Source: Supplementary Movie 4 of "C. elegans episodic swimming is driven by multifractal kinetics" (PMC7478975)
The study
The authors keep adult C. elegans singly in small liquid-filled chambers of a microfluidic device (WormFlo), film them for days, and analyse how each animal alternates between moving and not moving.

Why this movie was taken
It is a culture-condition comparison for the main recordings, which used M9 buffer with no energy source. Here wild-type (N2) animals, loaded as young adults, are perfused with M9 containing glucose and cholesterol as energy sources. The view shows the array of 108 disc-shaped chambers (9 rows of 12), one worm per chamber; each chamber is 2 mm across and 0.3 mm high, and a worm is about 1 mm long. A loading port opens in each chamber roof. Transmitted light, macroscope; no fluorescent marker is described, and the supplement does not explain the green and purple-grey colouring for this movie. Playback is 10,000× fast-forward, about 500 s between numbered frames; the printed clock runs from day 01 +H00M08 to day 06 +H18M45.

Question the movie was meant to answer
How does the swimming activity of individually housed worms behave over about six days when an energy source is supplied?

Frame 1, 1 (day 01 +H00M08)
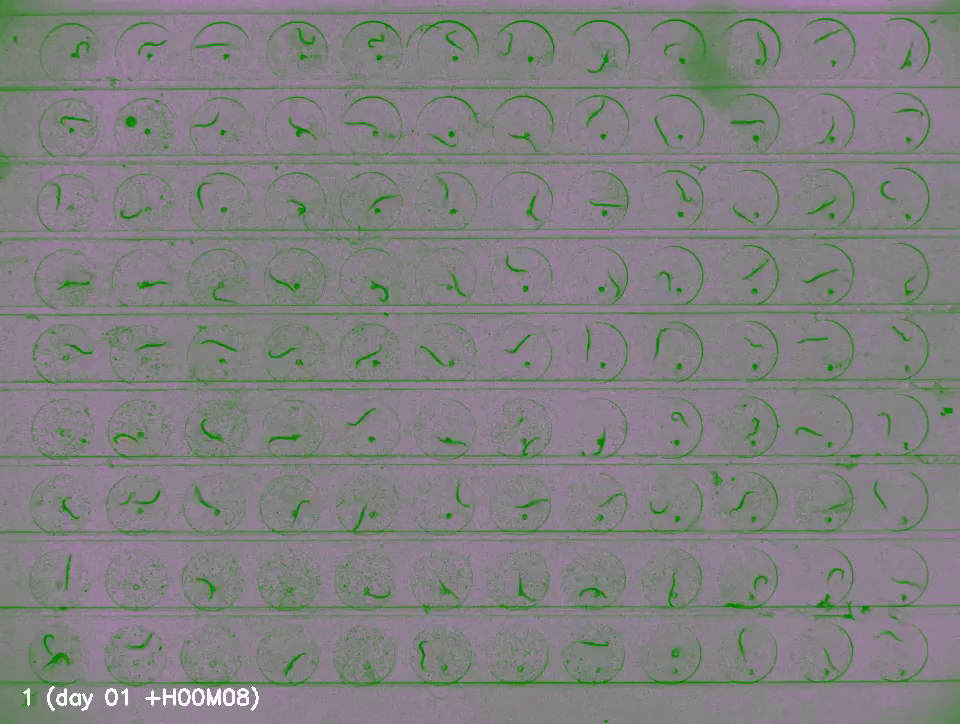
Each chamber holds one young adult hermaphrodite, housed apart from the others, so its bouts of movement and rest should come mostly from its own nervous system and metabolism. In *C. elegans* generally, cholinergic motor neurons contract body-wall muscle on one side while GABAergic neurons relax the other, producing alternating dorsoventral bends; in liquid these become swimming strokes, roughly one to two per second. Swimming is costly, and without bacteria the worm must draw on stored fat and glycogen. Here the perfusate supplies glucose as fuel, plus cholesterol, which worms cannot make and are known to need mainly for sterol signalling rather than as bulk fuel. The experiment asks how swimming and rest are distributed over six days with that supply.

Eight minutes in, most chambers contain a slender, adult-sized worm. Neighbours hold different postures, some in C- or S-shaped bends and others nearly straight, with no shared orientation. That fits animals caught at independent phases of swimming, but one frame cannot separate a stroke from a held posture, and 500 s between frames is far too sparse to follow strokes. A few chambers, mainly in the bottom rows, show no clear worm, and one corner chamber may hold two. The compact dark spot in most chambers is probably the loading port, not tissue.

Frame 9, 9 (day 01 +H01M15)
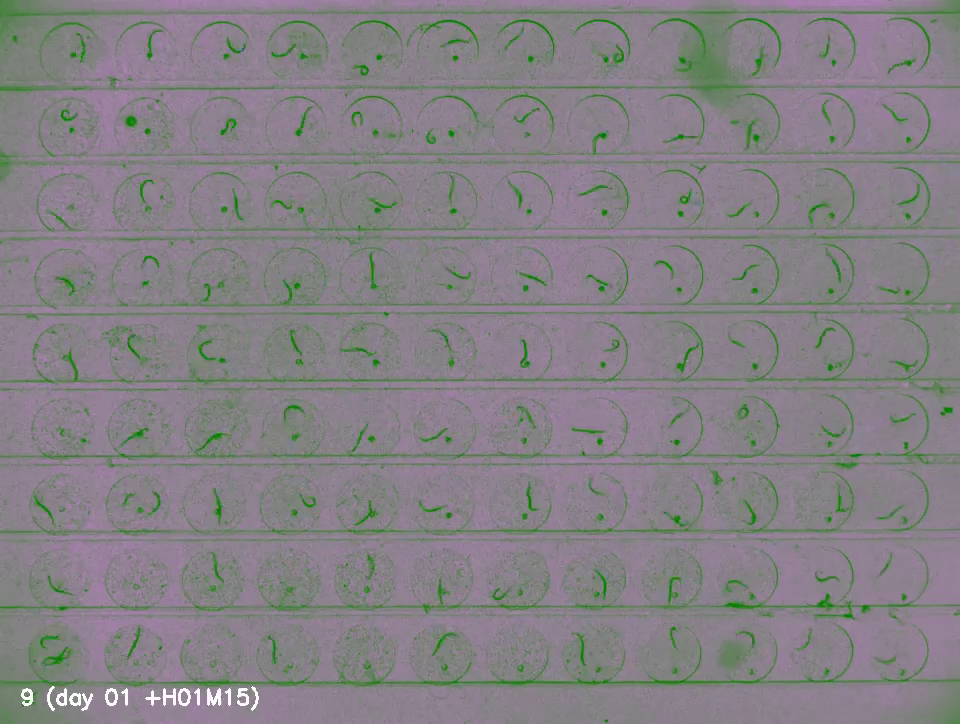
Over this first hour or so the worms remain mobile as a population. Nearly every occupied chamber now holds an animal in a new place, orientation and body shape, so neural drive to the body-wall muscle is still producing movement. Body size and contrast look unchanged. In earlier work on worms put into liquid, swimming ran nearly continuously for an hour or more before clear rest bouts began, and this window fits that early phase. A new posture shows only that a worm moved at some point, so short rests could go unseen.

Several worms are caught in tight rings, showing strong one-sided muscle contraction. These coils are scattered and absent from the same chambers earlier, so they are probably brief rather than lasting. It is too soon to credit glucose, since fat and glycogen stores should still suffice.

The few chambers without a clear worm still lack one and are probably empty, while the suspected corner pair still shows two bodies.

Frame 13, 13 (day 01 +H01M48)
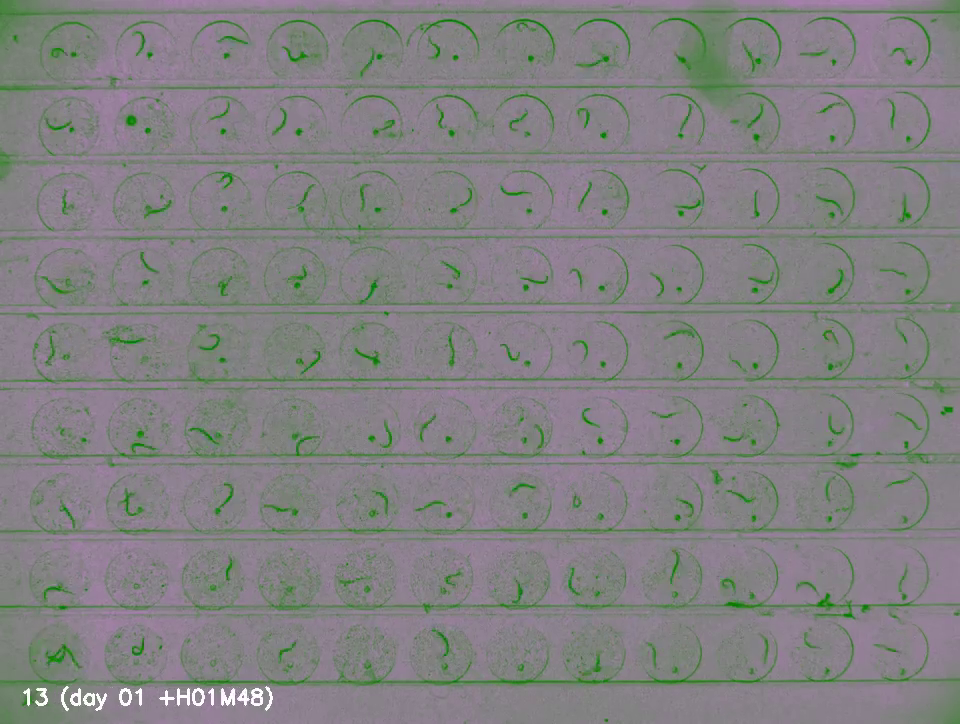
The worms stay active as a population into the second hour. Nearly every visible animal has again changed place, orientation and bend, so motor neurons and body-wall muscle are still driving repeated movement, with no sign of a shared pause.

The coils seen at 1 h 15 min have mostly opened into C or S shapes, while new loops have formed in other chambers. This supports the earlier view that they are passing deep bends rather than fixed contraction or paralysis. One or two worms kept a similar place and pose for part of the interval, which could be a short rest or a chance return to the same posture.

Stored fat and glycogen probably still cover the cost, so this persistence says nothing yet about glucose.

The corner chamber still shows crossing bodies, and a chamber near the lower left may also hold two worms, which would weaken the one-animal reading there.

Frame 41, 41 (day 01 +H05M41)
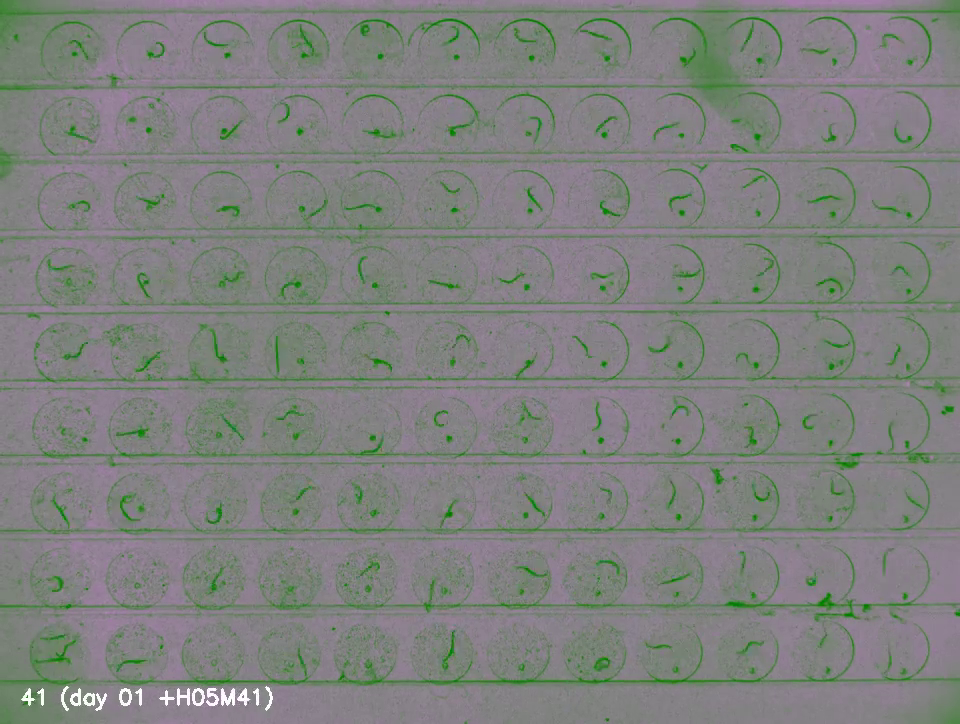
Nearly six hours in, the worms are still mobile as a population. Every occupied chamber shows a change of place or bend between samples 17 minutes apart, with no shared pause or build-up of fixed postures. Motor circuits and muscle therefore remain responsive, though the sampling cannot show whether swimming is still continuous or already broken by rests of minutes.

One worm near the end of the third row is coiled into a ring at about 4 h 35 and again at about 5 h 08, but lies open in a wide curve in between. These are therefore two separate deep bends, not one held rest. Coils elsewhere also come and go, arguing against paralysis.

Body size is not clearly altered, so stored fat and glycogen probably still contribute, and any effect of glucose is unresolved.

The corner chamber holds three worms, seen apart in several samples. The other suspected pair, near the lower left, shows one active worm and a slighter outline that stays in almost the same place, which could be a second, less active animal or debris. One second-row worm lies curled at its chamber's edge, possibly partly outside.

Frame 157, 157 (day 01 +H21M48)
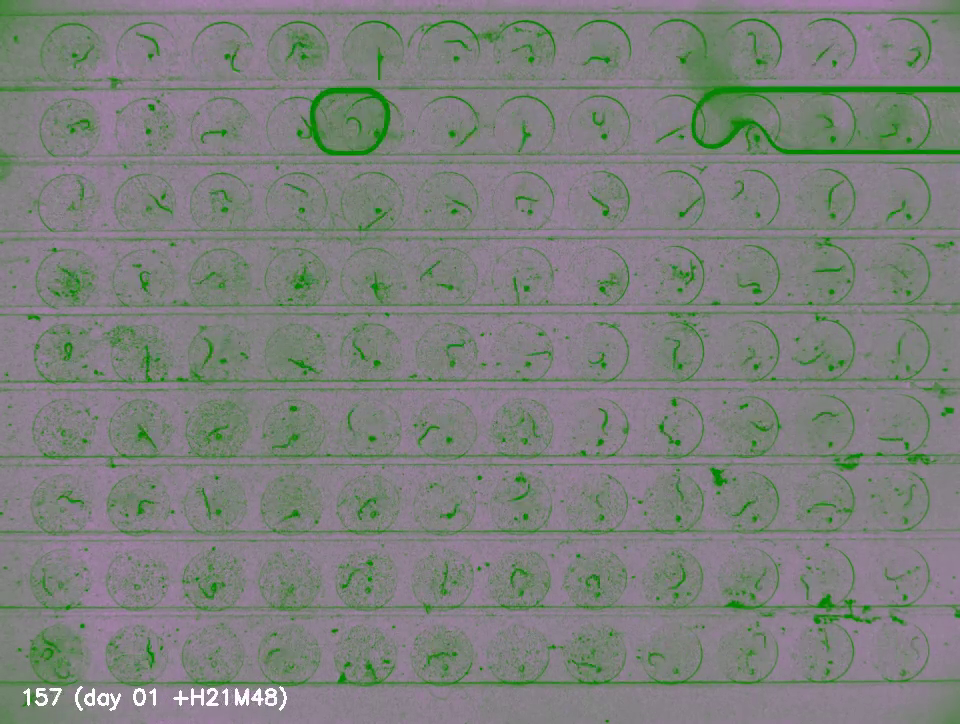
Nearly a day in, motor neurons and body-wall muscle still move almost every worm, with changes in more than 99% of comparisons between samples 17 minutes apart across the 16 hours and no shared arrest. Many worms look fainter, but their imaged length and width have hardly changed, so this is not evidence of wasting. Fuel use remains unmeasured.

One animal departs from the rest. From about 16 hours the worm in the sixth row's last chamber lies nearly straight along the lower edge and does not shift again in this interval, as in a long rest, trapping or failure.

The worms' surroundings also change. Dark clumps increase gradually from the first hours, roughly doubling by about 15 hours in the lower six rows; in one fourth-row chamber they build up around the worm. Microbial growth on the glucose is plausible and could add food, but delivered debris or eggs are alternatives. Most clumps look too large for single eggs.

At about 19 h 45, probable air bubbles enter the second row. They could disturb perfusion, oxygen and swimming there, although worms remain visible.

The second-row worm curled at its chamber's edge is soon back inside, arguing against escape.

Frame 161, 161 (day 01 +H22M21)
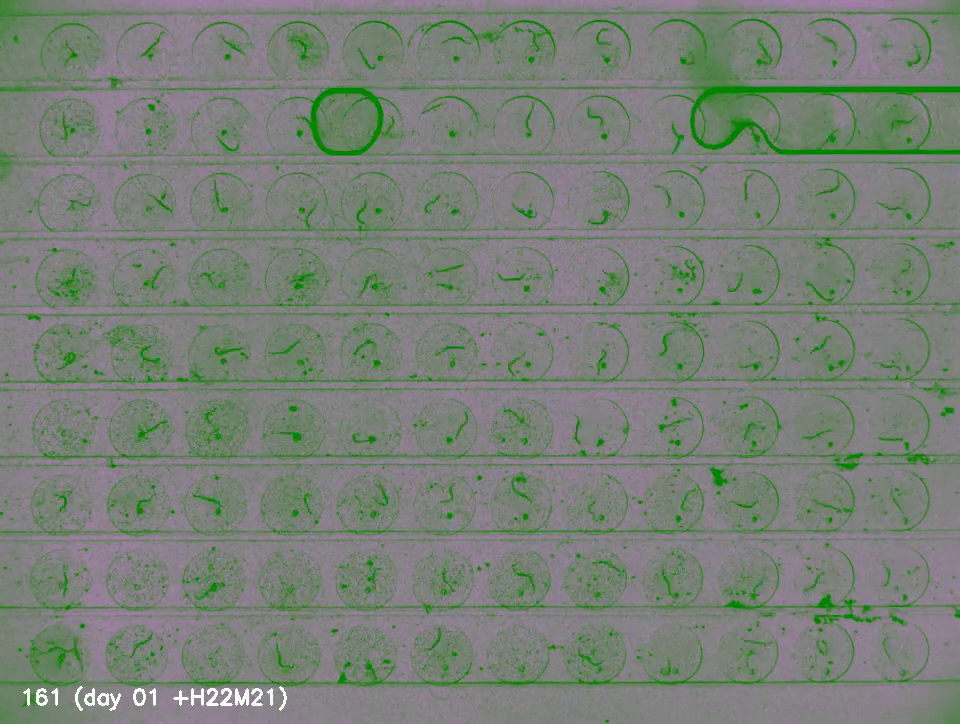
Motor neurons and body-wall muscle keep most worms moving across this half hour: nearly every clear animal changes place and bend between samples, with no shared pause. Against that background, a few individuals stay put. The worm in the last chamber of the sixth row lies nearly straight along the chamber's lower edge in every sample, and one near the middle of the fourth row holds its pose for about a quarter of an hour before turning. The second worm's recovery argues against paralysis or death and fits a reversible rest bout, although sparse sampling could miss brief movement. The first could be resting, stuck or failing, and only later movement would tell.

Worms beneath the second-row bubbles also change posture, so they still have liquid to bend in and enough oxygen to move. The smaller bubble shrinks slightly, probably as gas dissolves or escapes. Clumps change little, and fuel use remains unresolved.

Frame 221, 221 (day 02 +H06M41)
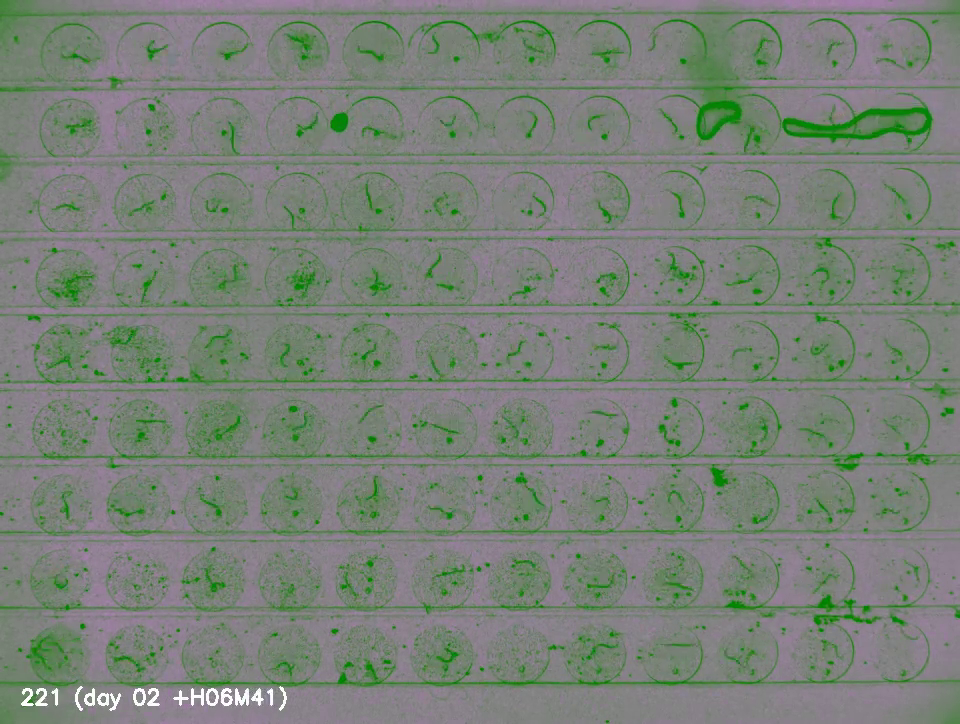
Thirty hours in, motor neurons and body-wall muscle still move most of the worms: about 98% of comparisons between samples 17 minutes apart show a new place or bend over these eight hours, with no shared arrest. The worm along its chamber's lower edge at the end of the sixth row starts moving again at about 6 h of day 2, after some 14 hours without a visible shift. It was therefore not dead, and either a very long reversible rest or temporary trapping fits. Stillness of that length cannot by itself be read as failure, and short rests elsewhere would still be missed.

Animals in the second row are regaining liquid. The smaller bubble shrinks steadily to a compact spot, and the larger one narrows and splits between about 4 h 30 and 5 h of day 2, probably as gas dissolves or escapes through the device. Worms there still change posture, so the bubbles did not stop them.

Clumps persist, with modest additions at most in some lower chambers, so microbial growth and debris or eggs remain unseparated. Sustained movement is compatible with glucose use, but stored fat or microbes could also supply it.

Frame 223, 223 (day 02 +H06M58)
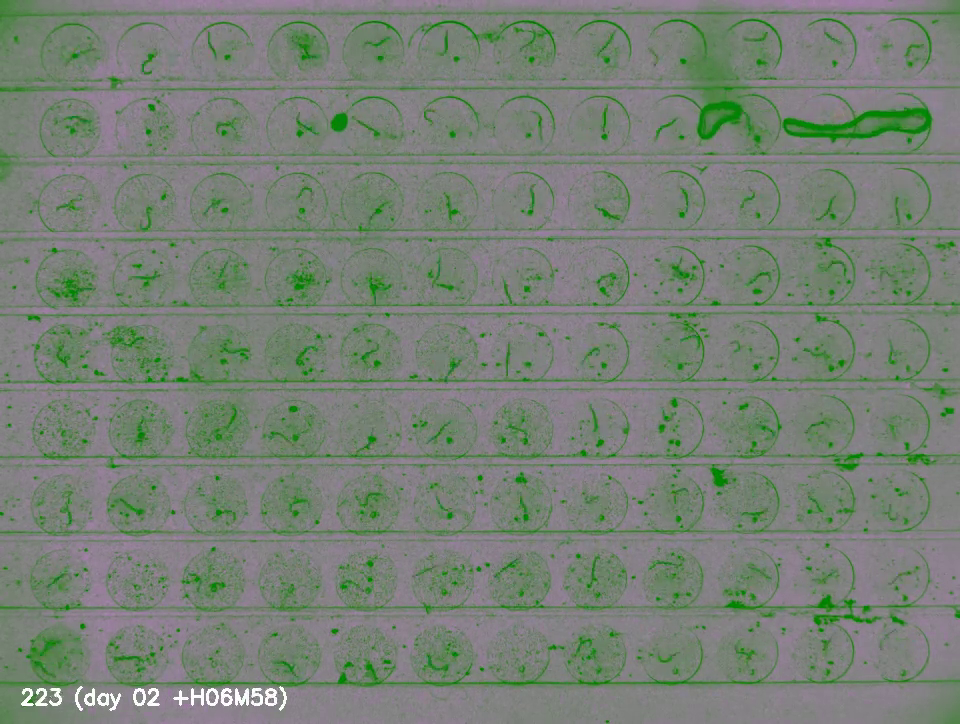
Worms are still being moved by their motor circuits and body-wall muscle about 31 hours in. Over these 17 minutes nearly every clearly visible animal takes up a new place or bend, including worms in clump-rich chambers of the fourth and fifth rows, so the surrounding material has not generally trapped them. Straight bodies become curved and curved ones straighten in different chambers, which fits independent activity rather than a shared response to flow.

A few animals change little: the worm low in the fourth chamber of the bottom row keeps a similar arc, and a curled outline among clumps in the eighth chamber of the fourth row also persists. Either could be resting, but two similar poses could also be chance, and the curled outline may be partly clump.

The bubbles and clumps barely change, so this short interval adds nothing about gas loss, microbial growth or glucose use.

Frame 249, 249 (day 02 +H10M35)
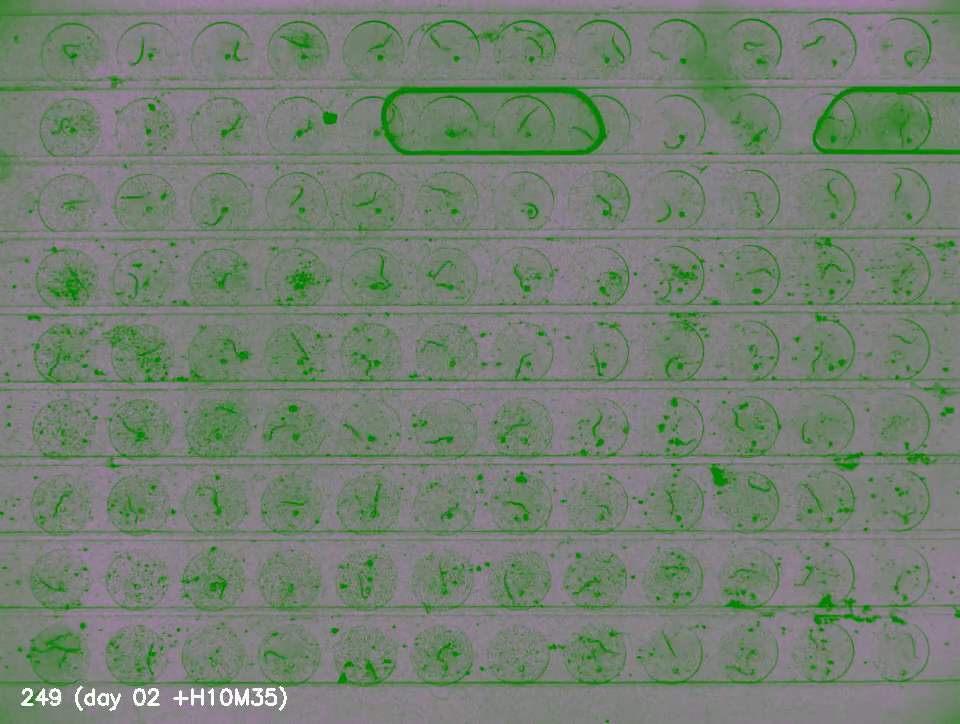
Motor neurons and body-wall muscle keep most worms moving to about 34 hours, with about 99% of comparisons showing a change of place or bend and no shared arrest. The worm low in the fourth chamber of the bottom row has left its arc, so that pose was not paralysis. The animal in the fourth row's eighth chamber stays among the same clumps, but its outline opens, curls and shifts from sample to sample, so it is probably a living worm with restricted movement rather than clump alone.

The second row's recovery of liquid has reversed: a large bubble covers the end of the row by about 7 h 30 and a second fills its middle by 7 h 50, probably carried in by the perfusion. The middle one then loses nearly a third of its length in under three hours, while the end one hardly changes. Worms beneath the middle bubble keep changing pose, so their chambers probably retain liquid. The animal in the last chamber moves after gas arrives, then looks similar for about an hour, perhaps resting or constrained. Their swimming should be read cautiously.

Clumps change little, leaving microbial growth and glucose use unresolved.

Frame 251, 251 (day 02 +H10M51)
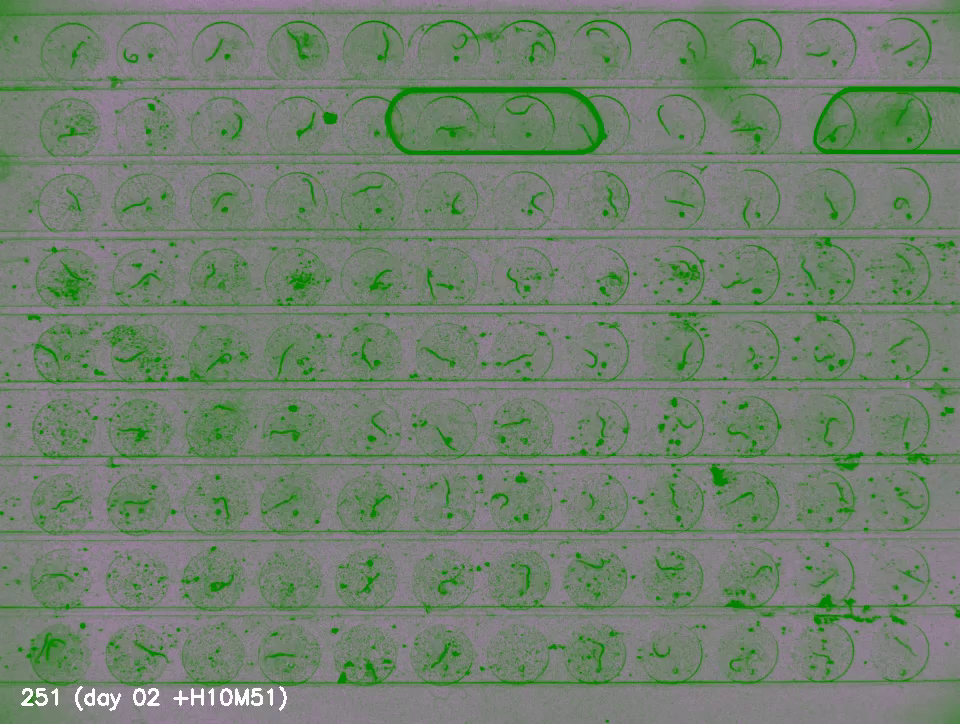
Motor neurons and body-wall muscle keep most worms moving across these 16 minutes: nearly every clear animal takes a new place or bend, each unlike its neighbours, with no shared arrest at nearly 35 hours. Under the middle bubble, one worm goes from nearly straight to a deep arc along the opposite side of its chamber, so it still has liquid to bend in and enough oxygen to move. Its neighbour at the bubble's end only tilts, perhaps resting or hampered by the gas-liquid edge.

The worm in the second row's last chamber appears to have shifted again, which favours a pause over lasting immobilisation. In the fourth row's eighth chamber, the worm among the clumps changes its curl again, which supports a living animal that moves little from its place. The worm beside it keeps a similar bend, as in a rest bout or by chance.

The middle bubble shrinks only slightly, clumps barely change, and glucose use remains unresolved.

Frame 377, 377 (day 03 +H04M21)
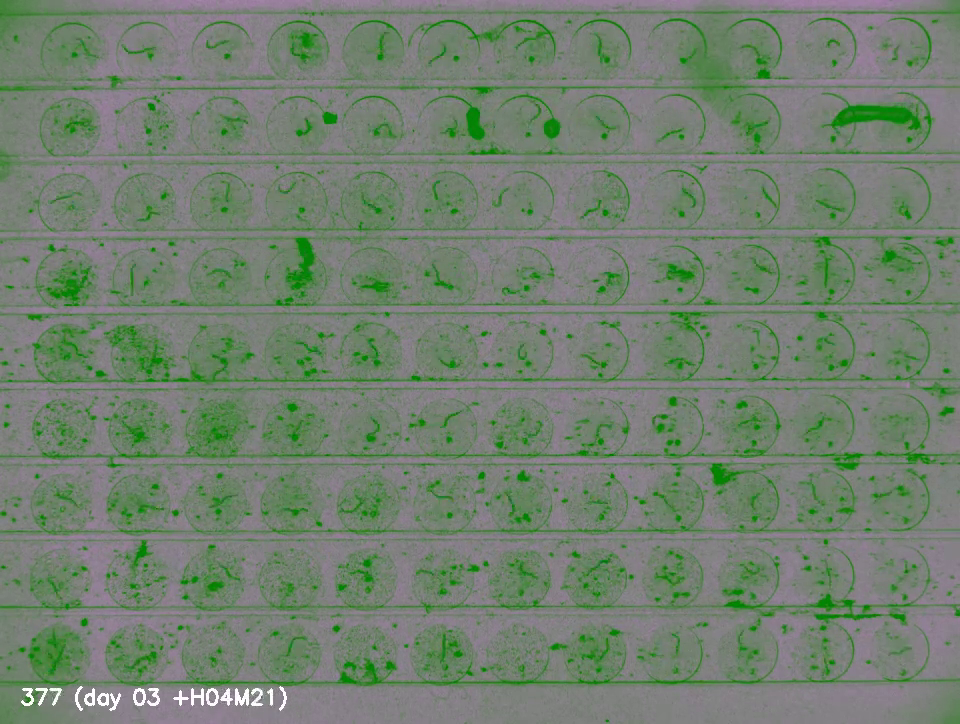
Motor neurons and body-wall muscle still move most of the worms at about 52 hours. Across these 17 hours about 99% of comparisons between samples 17 minutes apart show a new place or bend, with no shared arrest, although such samples cannot reveal how swimming and rest are divided. The worm in the third row's last chamber goes through curled, extended and compact poses, as expected if motor control remains intact. By contrast, the fourth row's eleventh worm settles lengthwise among clumps at about 1 h 20 of day 3 and then hardly shifts, the start of a rest or hindrance.

Second-row animals regain most of their liquid as the middle bubble splits and both bubbles shrink. New bubbles reach the first, fourth and eighth rows at about 18 h 50 of day 2, then shrink within hours. Dark material marks their former sites in the fourth and eighth rows, probably particles gathered at the retreating gas edge, or a last gas remnant in the fourth.

Some second- and third-row chambers look more speckled, which could be microbial growth, eggs or debris. Clumps now hide several worms, so a worm lost from view is not evidence of inactivity, and the part played by glucose remains unresolved.

